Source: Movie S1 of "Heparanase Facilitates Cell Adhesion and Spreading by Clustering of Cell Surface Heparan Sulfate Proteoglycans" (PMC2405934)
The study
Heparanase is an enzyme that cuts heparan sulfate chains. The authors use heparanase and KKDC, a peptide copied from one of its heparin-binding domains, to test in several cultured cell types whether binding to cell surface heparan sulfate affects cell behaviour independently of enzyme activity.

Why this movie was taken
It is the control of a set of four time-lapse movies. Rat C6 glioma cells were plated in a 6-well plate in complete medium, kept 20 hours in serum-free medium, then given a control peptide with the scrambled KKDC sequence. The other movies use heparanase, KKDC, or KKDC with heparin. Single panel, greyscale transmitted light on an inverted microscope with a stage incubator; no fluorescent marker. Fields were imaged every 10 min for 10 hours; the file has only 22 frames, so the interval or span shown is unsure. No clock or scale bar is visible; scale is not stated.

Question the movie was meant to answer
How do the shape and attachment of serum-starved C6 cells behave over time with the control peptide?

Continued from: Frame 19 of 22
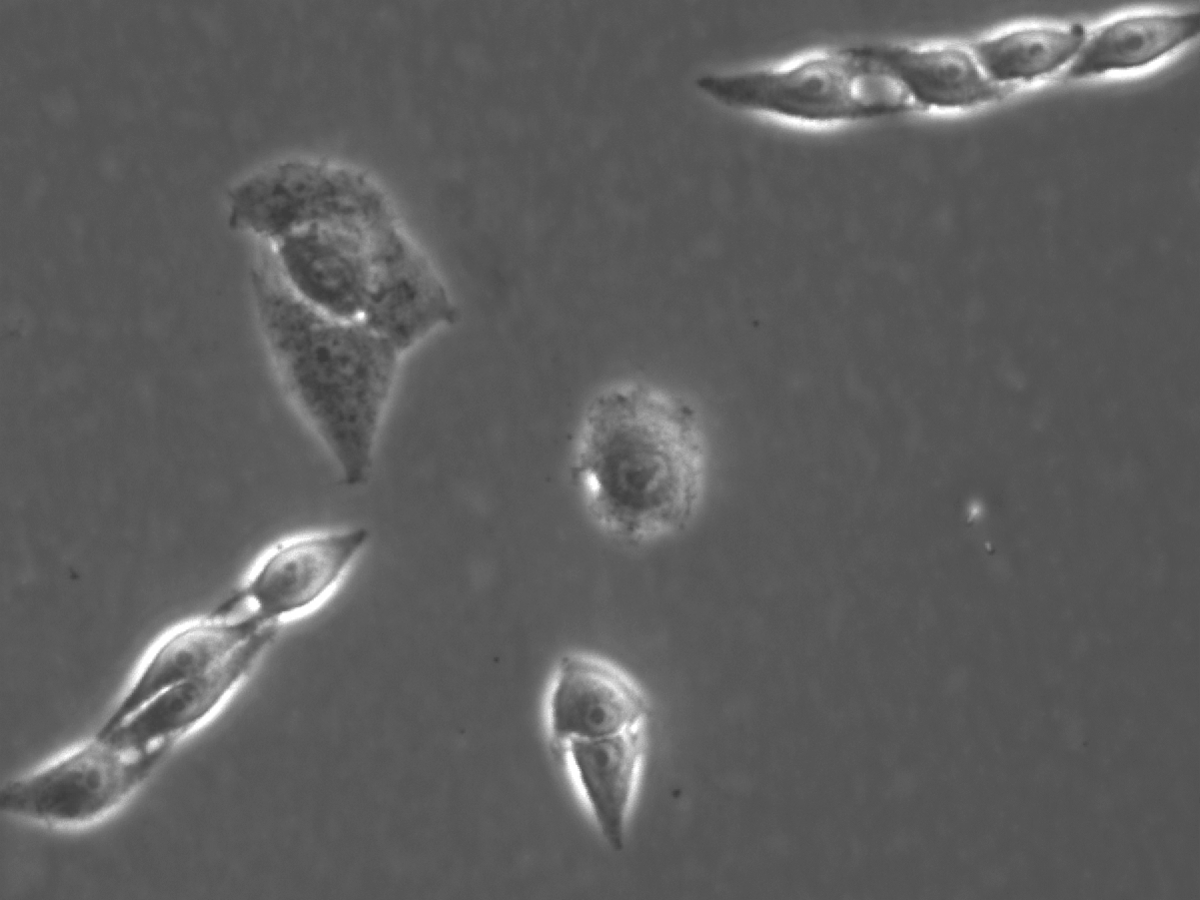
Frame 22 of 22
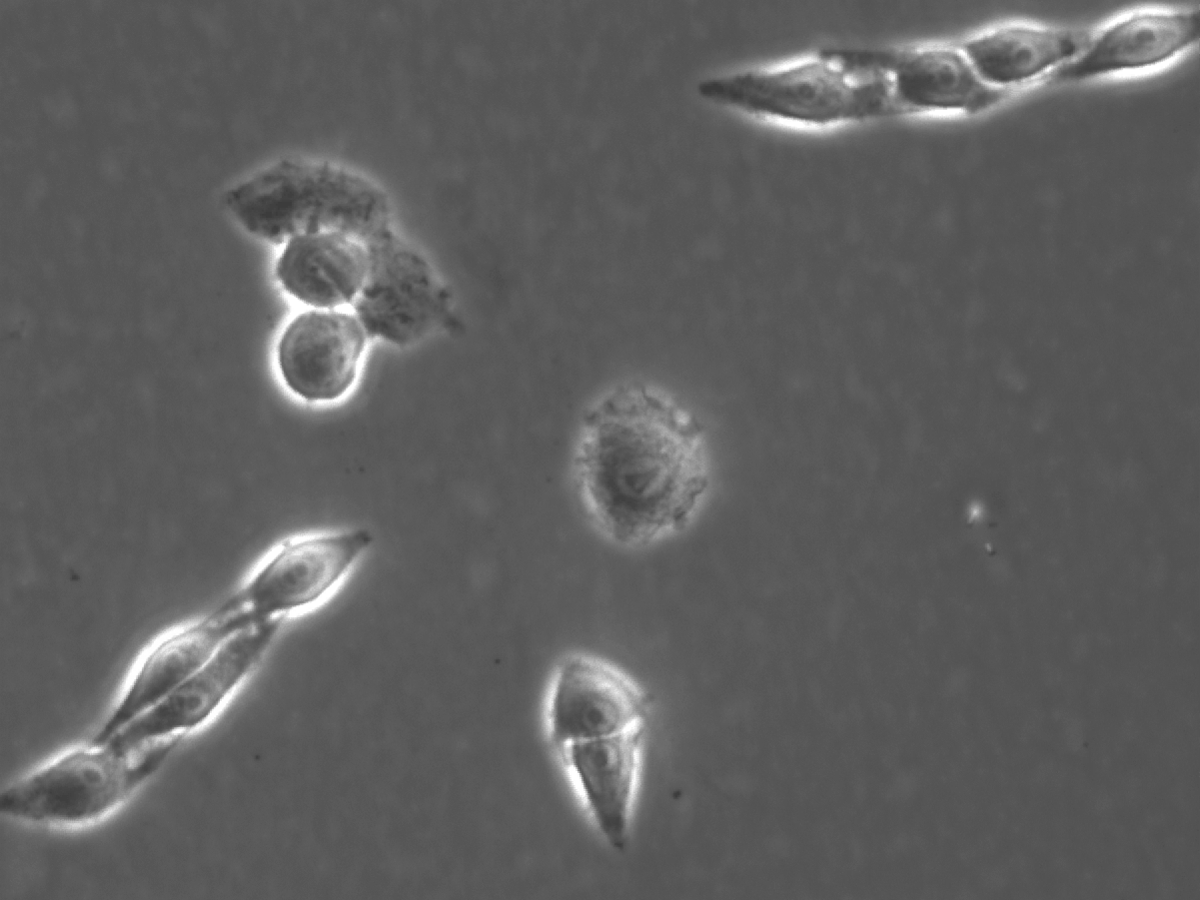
The lower flat cell of the cluster gives up its grip on the dish and rounds into a sphere, probably as it enters mitosis. Its nucleus and nucleoli are distinct in frame 20 but no longer visible in frame 21, while its margins smooth and it still holds its long tip. By frame 22 it has retracted to a strongly haloed ball beside the oval cell. Losing nuclear detail before rounding fits nuclear envelope breakdown, followed in other cells by focal adhesion disassembly at mitotic entry (PMC9106588) and rising cortical tension. No chromosome plate is resolved and the movie ends before any division. Partial loss of adhesion can also round interphase cells (PMC10165398), so detachment remains possible.

The oval cell thickens too, and it does so first: its border is bright all round by frame 20, while the lower cell is still flat with its nucleus intact. The neighbour's release therefore cannot have started this, though it may add to the final rounding. The oval's round nuclear outline gives way to a line across the cell, which could be a fold or chromosomes.

The file swellings refill and shrink, the lone cell's notch disappears, and the pair holds still. Over the movie, abrupt shape change stays mostly within the cluster. Most other cells remain attached and compact, but slowly flatten: the lone cell's halo falls by about 70% and the pair's by about a third, while the nearer file's is unchanged.

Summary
C6 glioma cells balance integrin anchorage and actin-driven spreading against actomyosin tension. In other adherent cells, syndecans tune this balance. Here, serum-starved cells mostly stay attached and compact. In frame 1, two files, a pair and a lone cell are thick and haloed, while a cluster holds two flat cells with a thicker oval one between them.

In the cluster, the upper cell rounds up in frames 2-3, and by frame 5 two bodies respread. Four nuclei by frame 7, where there were three cells, make division likely. The oval cell flattens by frame 10 and is compact again by frame 13. In frames 19-20 it thickens further; then the lower cell loses nuclear detail in frame 21 and rounds by frame 22, probably entering mitosis.

Elsewhere, contacts gap and close, with bleb-like swellings, as contractility fluctuates. Underneath, there is slow flattening: the lone cell's halo falls by about 70% and the pair's by about a third. One file end cell thins around frame 12, and the other file's free end cell lengthens until about frame 16. The frames are probably about half an hour apart (10 hours over 22 frames). In a companion movie a flat cell appears to become two round daughters between consecutive frames, too fast for 10-minute steps.

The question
Partly answered. Most cells outside the cluster keep a spindle or compact shape and stay on the dish from frame 1 to frame 22; none visibly floats away. They are not fixed, however: the lone cell, the pair and one file slowly flatten or lengthen, while the nearer file's overall halo is unchanged. The largest shape changes, in the cluster, probably follow cell division in frames 2-10 and 20-22, so they need not reflect the peptide.

The culture is therefore slowly spreading, not static, and any KKDC effect must exceed that drift. Total cell footprint grows by about 18% here, against about 65% in the heparanase movie and 57% in the KKDC movie. Those fields differ in crowding and also contain dividing cells, so this is only a hint. The file is identical, frame for frame, to the one supplied as KKDC plus heparin, so the movie cannot settle which treatment these cells received. It cannot measure adhesion strength, nor show that the peptide is inert without an untreated culture. One field with about 14 cells is a small sample.

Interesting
1. Cells in the cluster appear to divide despite starvation: one in frames 2-5, and probably one or two begin mitosis by frame 22, where the line across the oval cell could be a metaphase plate. Flatness is probably not required, because compact, haloed cells also divide in the KKDC movie; cells already past the G1 restriction point, or autocrine growth factors, are alternatives. I am confident about the first division, less so about the later roundings. DNA and cyclin reporters, in untreated starved cells, would test this.

2. The middle cells of the nearer file lie end to end in frame 1 but side by side in frame 22. They may use each other as a substrate when the dish offers little grip. The rearrangement is clear; the mechanism is a guess. N-cadherin blockade or more matrix coating could test it.

3. The lone cell loses its process and stays nearly radial as it thins, with a ruffled margin, while the pair becomes more elongated. Contact may help maintain polarity; with one cell, confidence is low. Comparing many isolated and paired cells, with Rac1 sensors, would test this.

